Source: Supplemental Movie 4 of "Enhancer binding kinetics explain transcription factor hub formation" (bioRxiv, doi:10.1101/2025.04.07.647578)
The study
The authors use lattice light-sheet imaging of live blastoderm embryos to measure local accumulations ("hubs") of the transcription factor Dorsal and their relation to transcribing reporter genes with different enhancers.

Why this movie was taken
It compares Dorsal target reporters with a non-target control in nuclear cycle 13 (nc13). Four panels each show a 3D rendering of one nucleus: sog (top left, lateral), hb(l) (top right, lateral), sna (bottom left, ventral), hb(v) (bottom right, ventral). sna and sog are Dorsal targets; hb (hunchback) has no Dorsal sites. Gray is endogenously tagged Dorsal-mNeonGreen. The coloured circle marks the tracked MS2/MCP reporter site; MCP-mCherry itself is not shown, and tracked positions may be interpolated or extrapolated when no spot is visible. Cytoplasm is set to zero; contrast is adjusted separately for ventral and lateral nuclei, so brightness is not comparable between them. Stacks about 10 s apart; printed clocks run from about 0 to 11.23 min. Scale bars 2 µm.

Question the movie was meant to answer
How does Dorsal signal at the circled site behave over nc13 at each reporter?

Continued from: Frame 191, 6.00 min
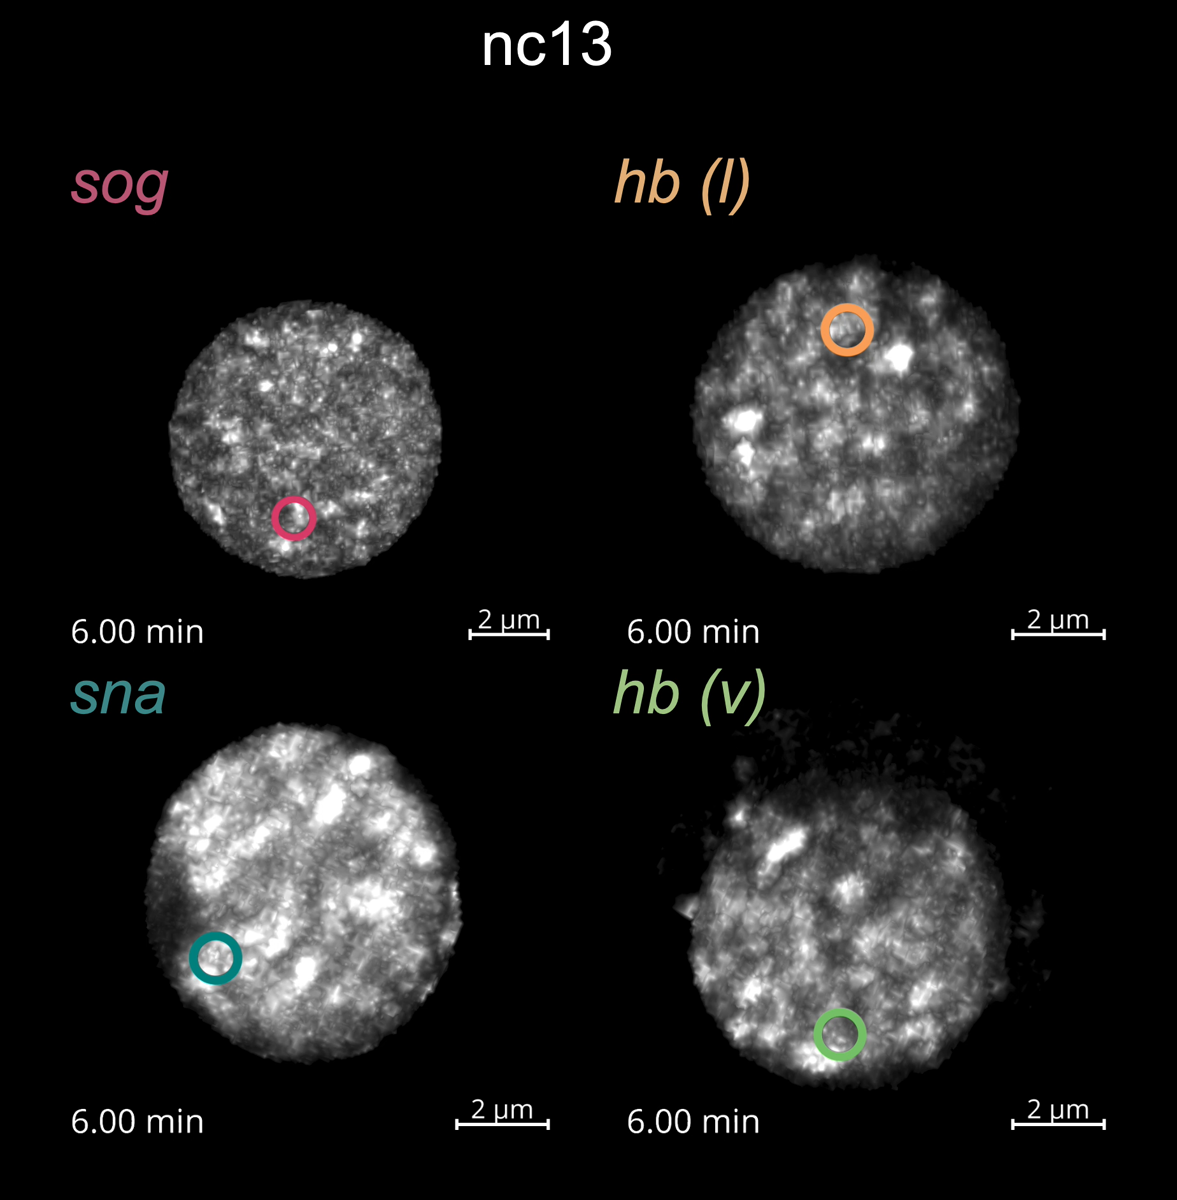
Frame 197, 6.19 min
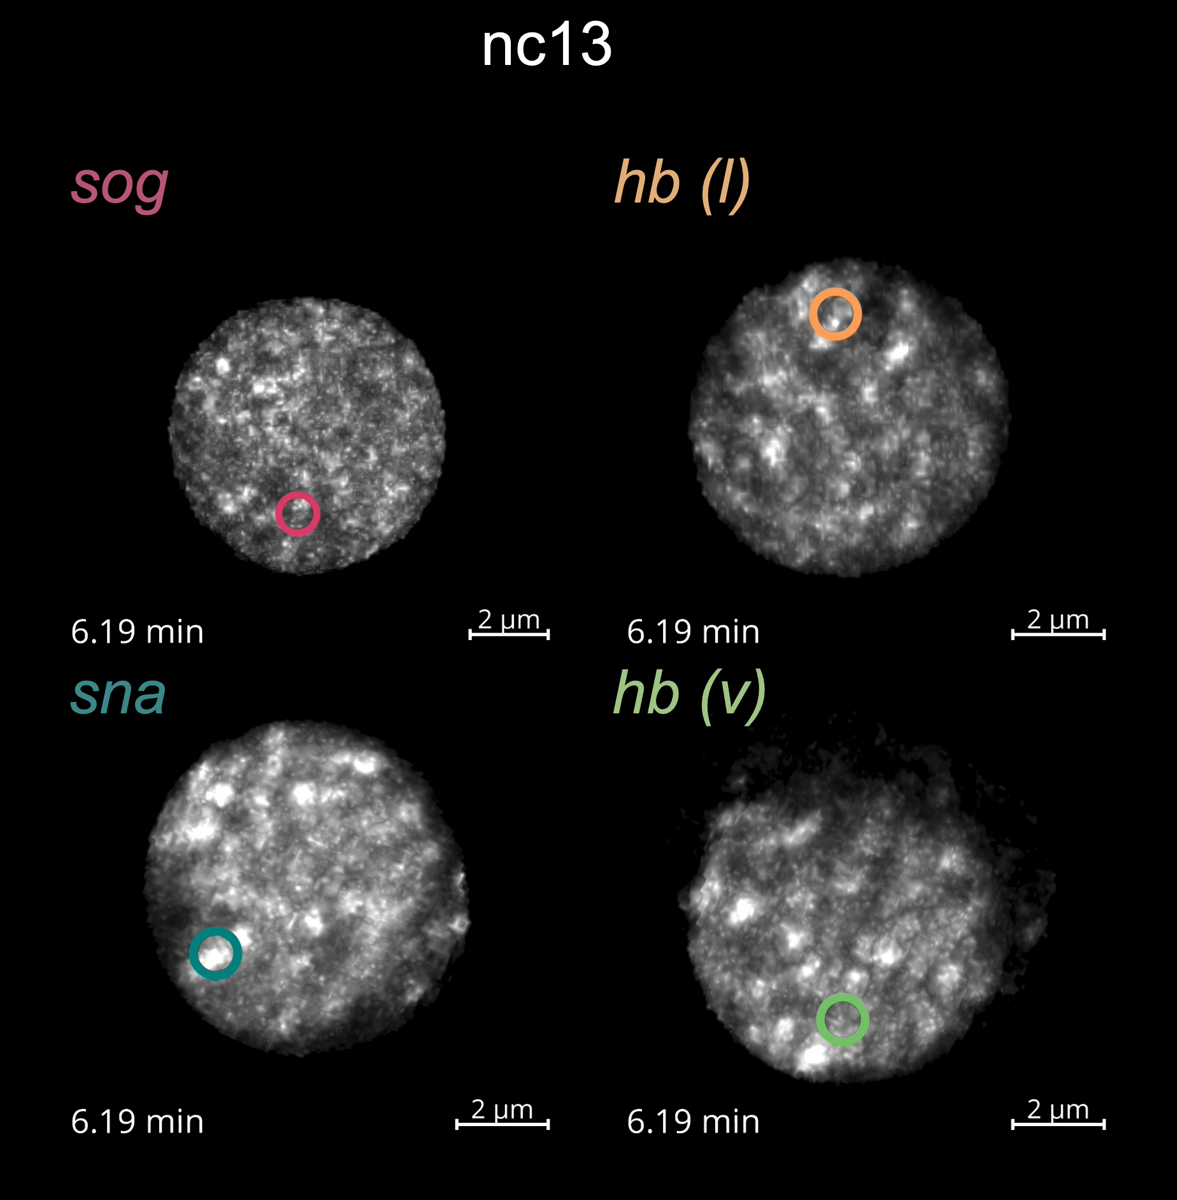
Dorsal holds at the *sna* enhancer while the rest of the nucleus dims. Within one stack step the granules in the circle resolve into a compact, bright patch, now among the densest in the nucleus. The average signal in the circle barely changes, but typical nucleoplasm drops by almost a fifth and most of the other large patches fade or break up, so the site rises to about 1.6 times its local level. That weakens the idea that this locus simply sits in a Dorsal-rich region, and favours Dorsal being retained at the site. Dorsal has now been in or beside this locus for about 90 s, strong and weak by turns, as a hub of briefly bound molecules would be. Motion blur at 6.00 min may exaggerate the sharpening.

The *sog* site keeps only a granule near its margin, with a dim centre, so its last contact was brief too. At *hb(l)*, a small focus lies in the circle beside a denser patch while the nucleus's brightest foci weaken, so a non-target still meets Dorsal. The *hb(v)* site stays dim to moderate, although the dense rim patch nearby persists, again proximity without filling the site.

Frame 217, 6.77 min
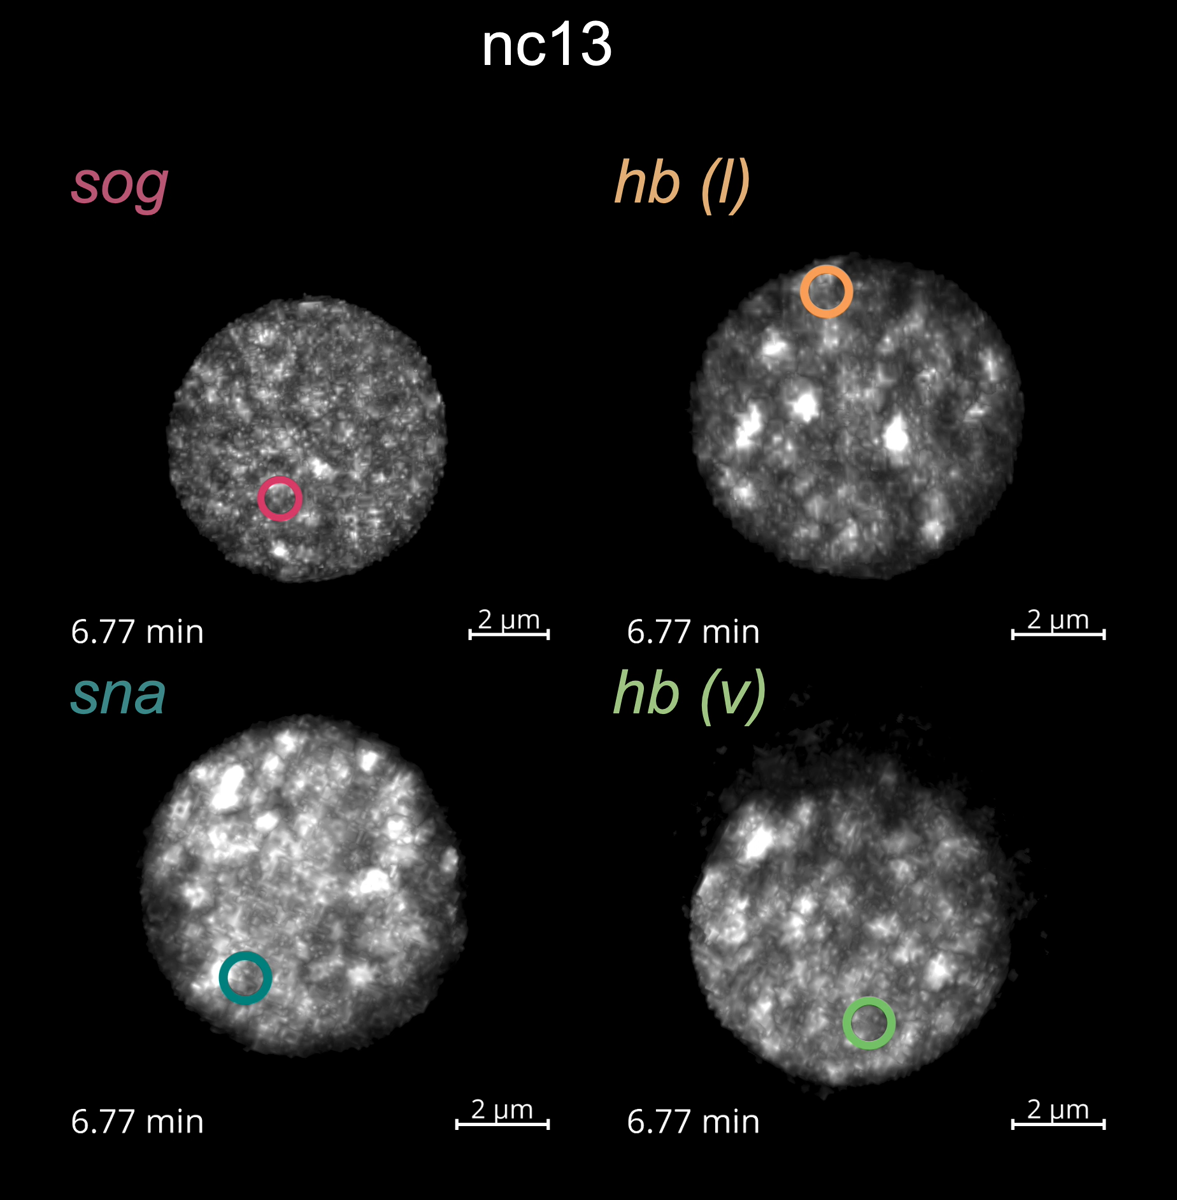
Dorsal stays concentrated at the *sna* enhancer for one more stack, then the accumulation weakens or separates from the locus. The circle still encloses a bright patch at 6.39 min, is weaker at 6.58 min and has a fairly dim centre by 6.77 min, with dense Dorsal just outside toward the nuclear rim. The nucleus is streaked at 6.39 and 6.58 min, probably by motion, but the site remains weak once its foci sharpen, so blur alone does not explain the loss. As at 5.23 min, Dorsal may have unbound or the tracked position may lie slightly off the patch; a return would favour a fluctuating hub.

The *sog* enhancer has a bright granule beside it at 6.39 min but retains none.

The *hb(l)* site loses its focus by 6.39 min, while Dorsal forms several large, compact foci elsewhere by 6.77 min, showing that strong accumulation does not require an active tracked target. The *hb(v)* site rises to about 1.4 times its local level at 6.39 and 6.58 min, then returns to it by 6.77 min as the neighbouring rim patch disperses or moves away. This non-target therefore also gains and loses Dorsal within tens of seconds, though motion streaking in that nucleus makes the gain less certain.

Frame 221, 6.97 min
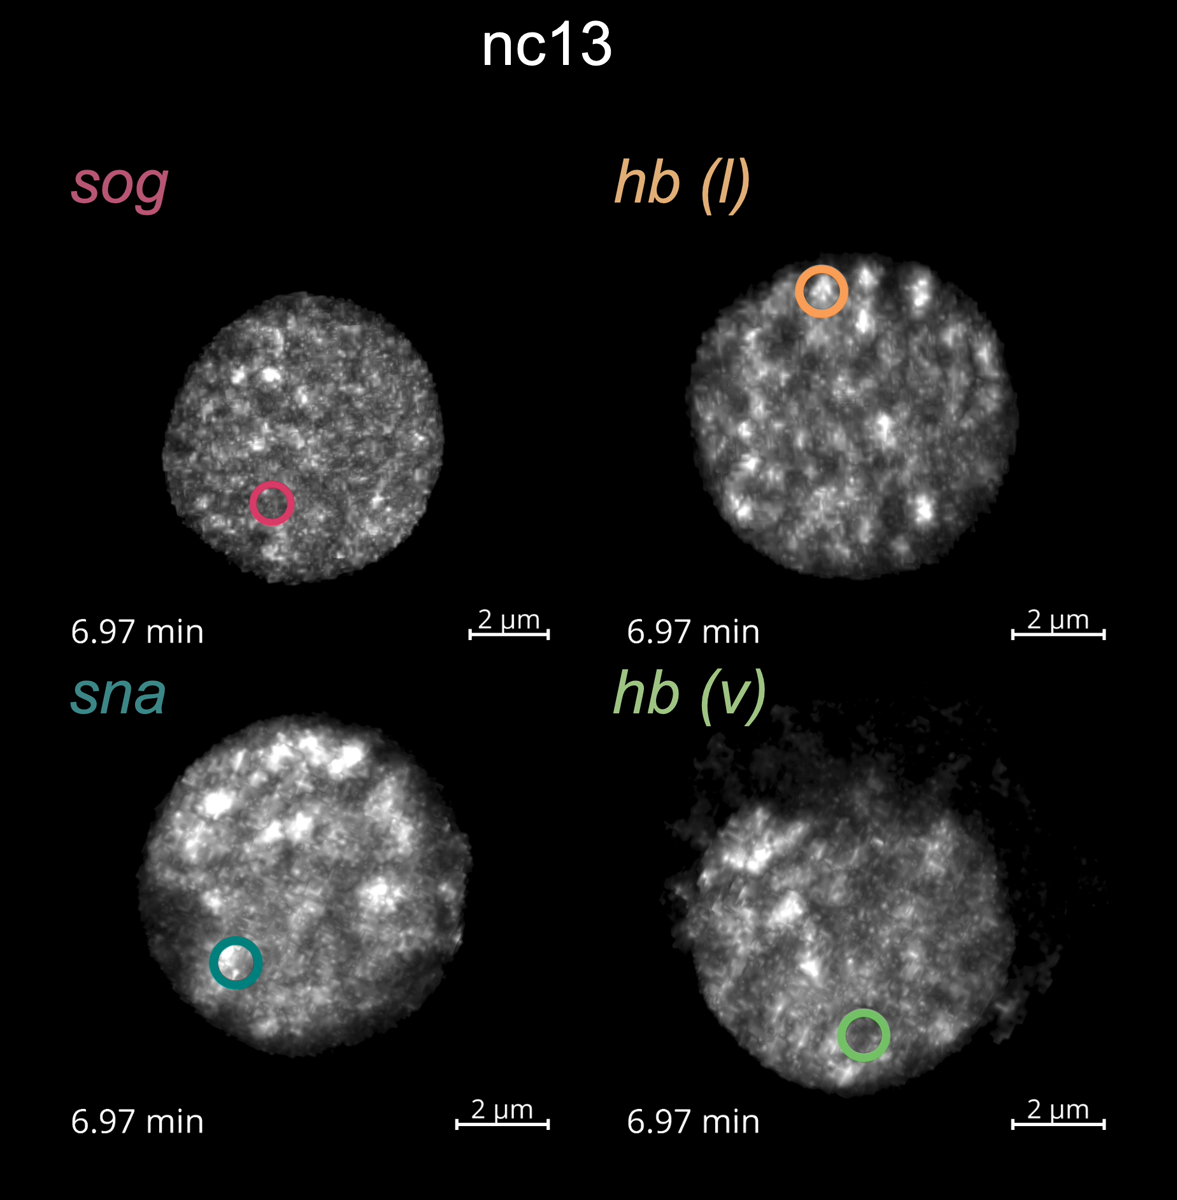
Dorsal returns to the *sna* enhancer: the circle now encloses a compact patch, among the brightest in the nucleus and set apart from evenly moderate nucleoplasm nearby. The tracked site has moved toward where the dense Dorsal lay just outside it one stack ago, so the loss at 6.77 min was probably at least partly a separation of locus and patch, or a tracking offset, rather than full unbinding. Dorsal has now recurred in or beside this site for about 2.3 min, which supports a fluctuating hub sustained by repeated binding.

The *hb(l)* control gains a bright focus in the same stack step, at about 1.7 times its local level, while the nucleus's large compact foci mostly disperse or leave view and others appear near its site. This non-target was also enriched at 6.00 and 6.19 min, so neither one bright stack nor a return is target-specific. What sets *sna* apart so far is that it is enriched in most stacks, with few gaps.

The *sog* site stays dim despite bright granules elsewhere. The *hb(v)* site is also dim, though streaking and extra fragments around that nucleus suggest movement and poorer segmentation.

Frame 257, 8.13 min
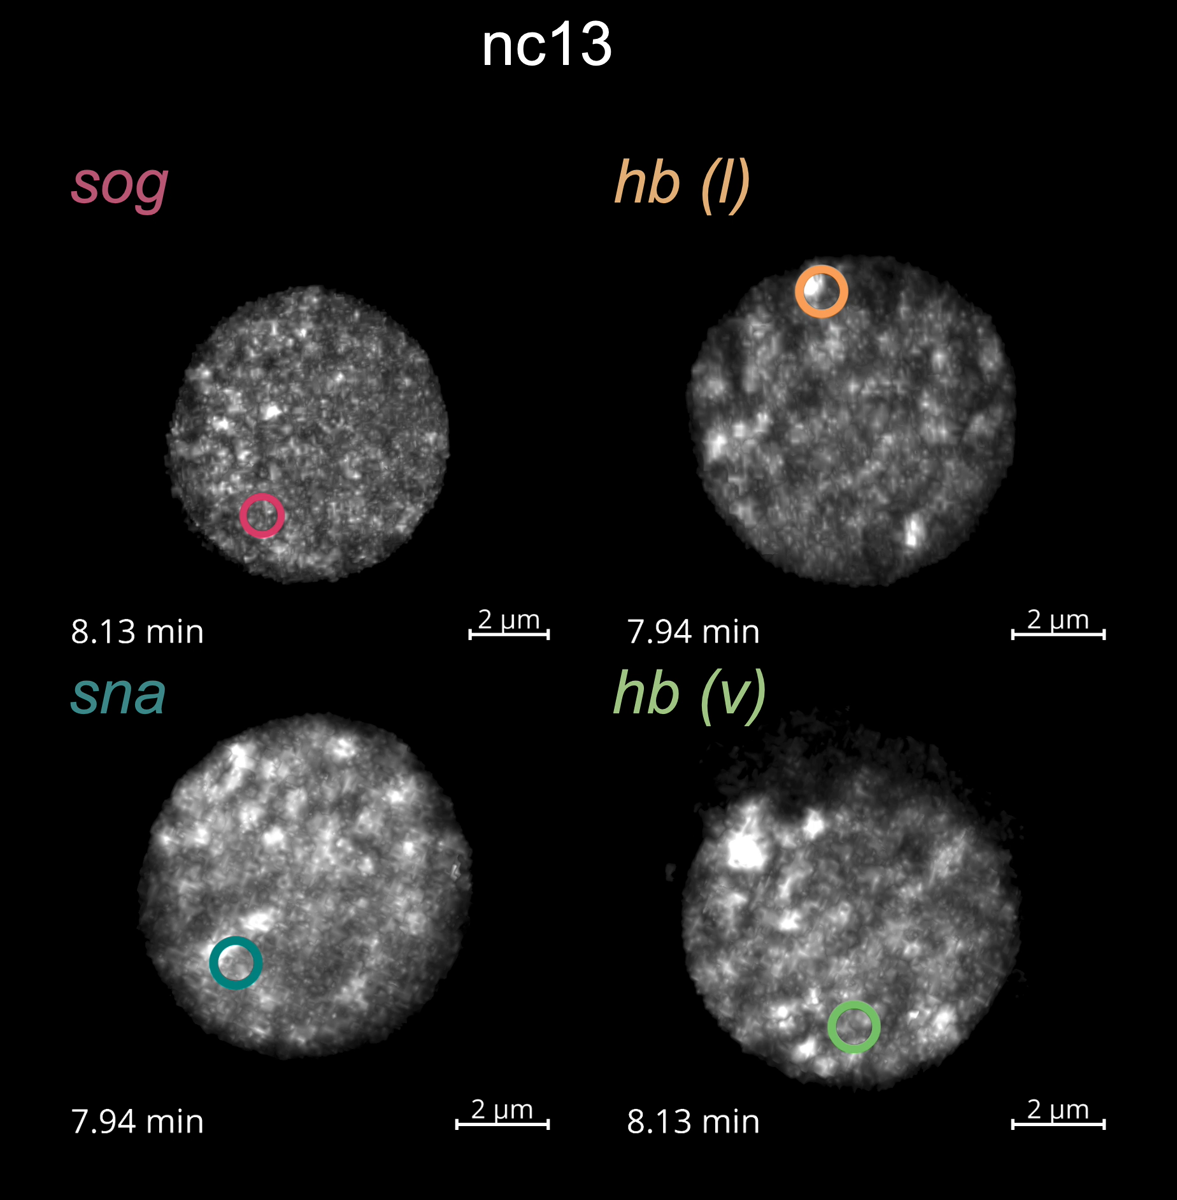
Dorsal keeps fluctuating at the *sna* enhancer without ever clearing from it. The bright patch is only moderate by 7.16 min, partly recovers at 7.35 min, is bright again at 7.55 min and then weakens. By 7.94 min, the latest stack for this nucleus, the site holds moderate signal, still about 1.25 times its local level, with a denser patch just beside it. Dorsal has now recurred in or beside this locus for about 3.3 min, as expected if molecules repeatedly bind and leave.

The *sog* enhancer has a sharper but briefer encounter: a bright cluster fills much of its circle at 7.55 min and is gone by 7.74 min, which fits short-lived binding where Dorsal is scarcer, or chance contact.

The *hb(l)* focus weakens at 7.16 min rather than vanishing. The site stays slightly enriched, at 1.1 to 1.2 times its local level, until a compact, bright focus returns against one side at 7.94 min, so a non-target can stay near Dorsal for about a minute. The *hb(v)* site stays dim to moderate. A large accumulation far from it keeps its place in the nucleus for well over a minute and becomes more compact, probably Dorsal at other chromatin or an aggregate.

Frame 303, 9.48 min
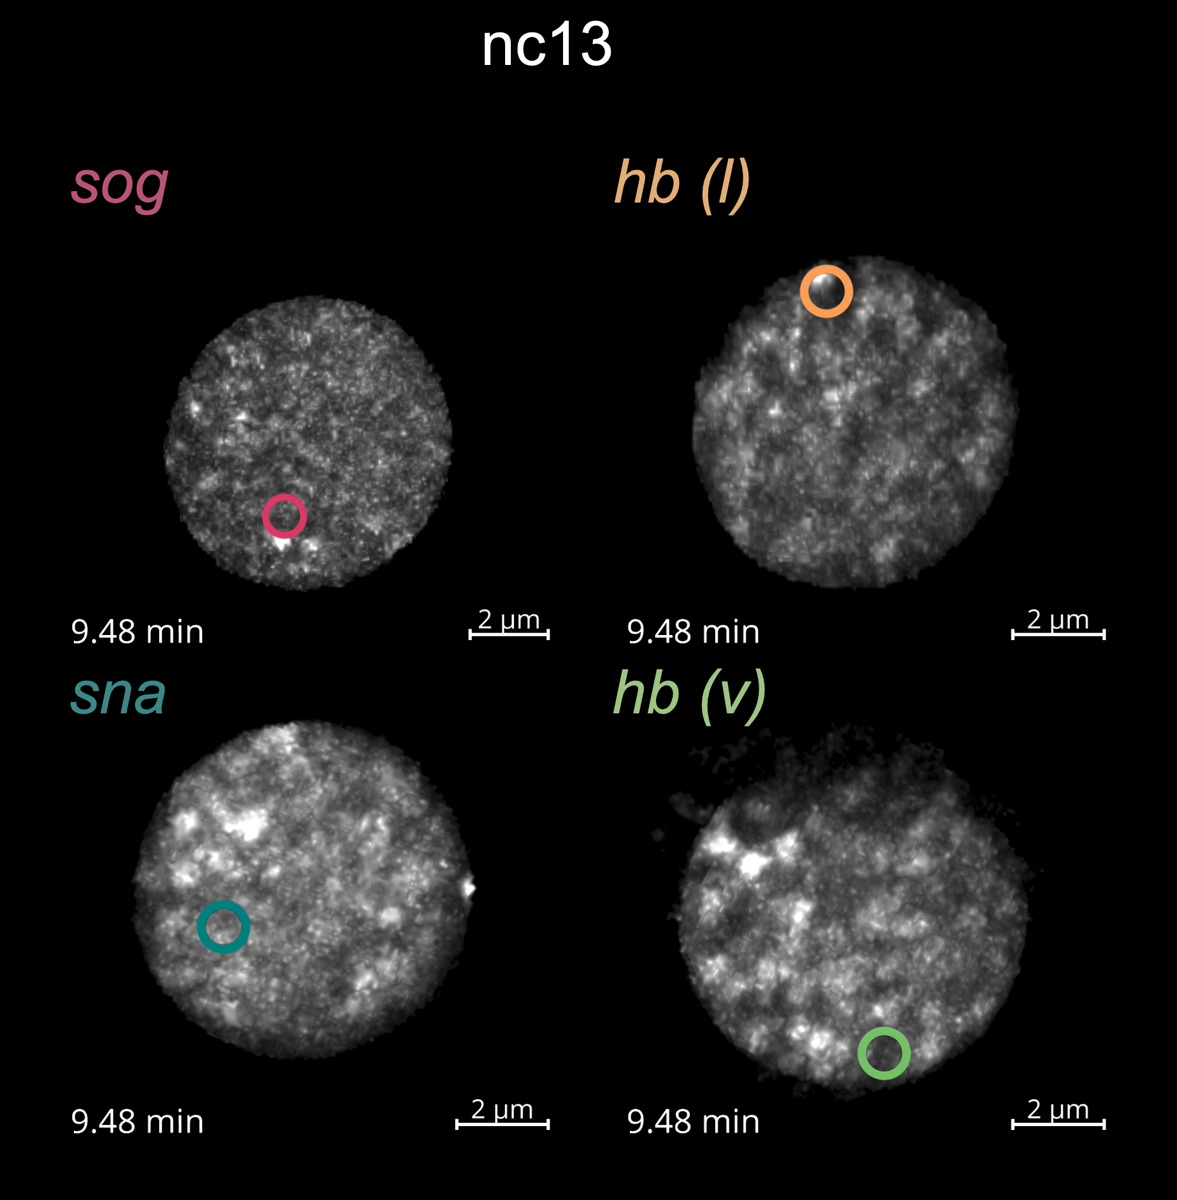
Dorsal peaks once more at the *sna* enhancer and then falls to background. A bright patch fills part of the circle at 8.13 min and is at the local level by 8.52 min. At 8.71 min a compact patch fills it, the brightest in the nucleus at about 1.6 times its local level, but by 8.90 min the site is only moderate, and by 9.48 min it matches nearby nucleoplasm. Dorsal has thus recurred here for about 4 min, each peak lasting seconds to tens of seconds, consistent with a hub of briefly bound molecules. The final decline could be unbinding, perhaps as interphase nears its end, or an extrapolated position drifting off the locus.

The *sog* site holds a small cluster at 8.32 min, and weaker granules stay in or against the circle through 8.90 min before it dims. At roughly 35 s this is one of its longer contacts, but a weak one. A bright granule touches its edge at 9.48 min.

The *hb(l)* focus is gone by 8.13 min and signal returns only at 9.48 min, toward the rim. The *hb(v)* site stays mostly dim, while the large distant accumulation keeps its place and spreads into several lumps. All four nuclei remain intact and retain Dorsal, so none has visibly entered mitosis.

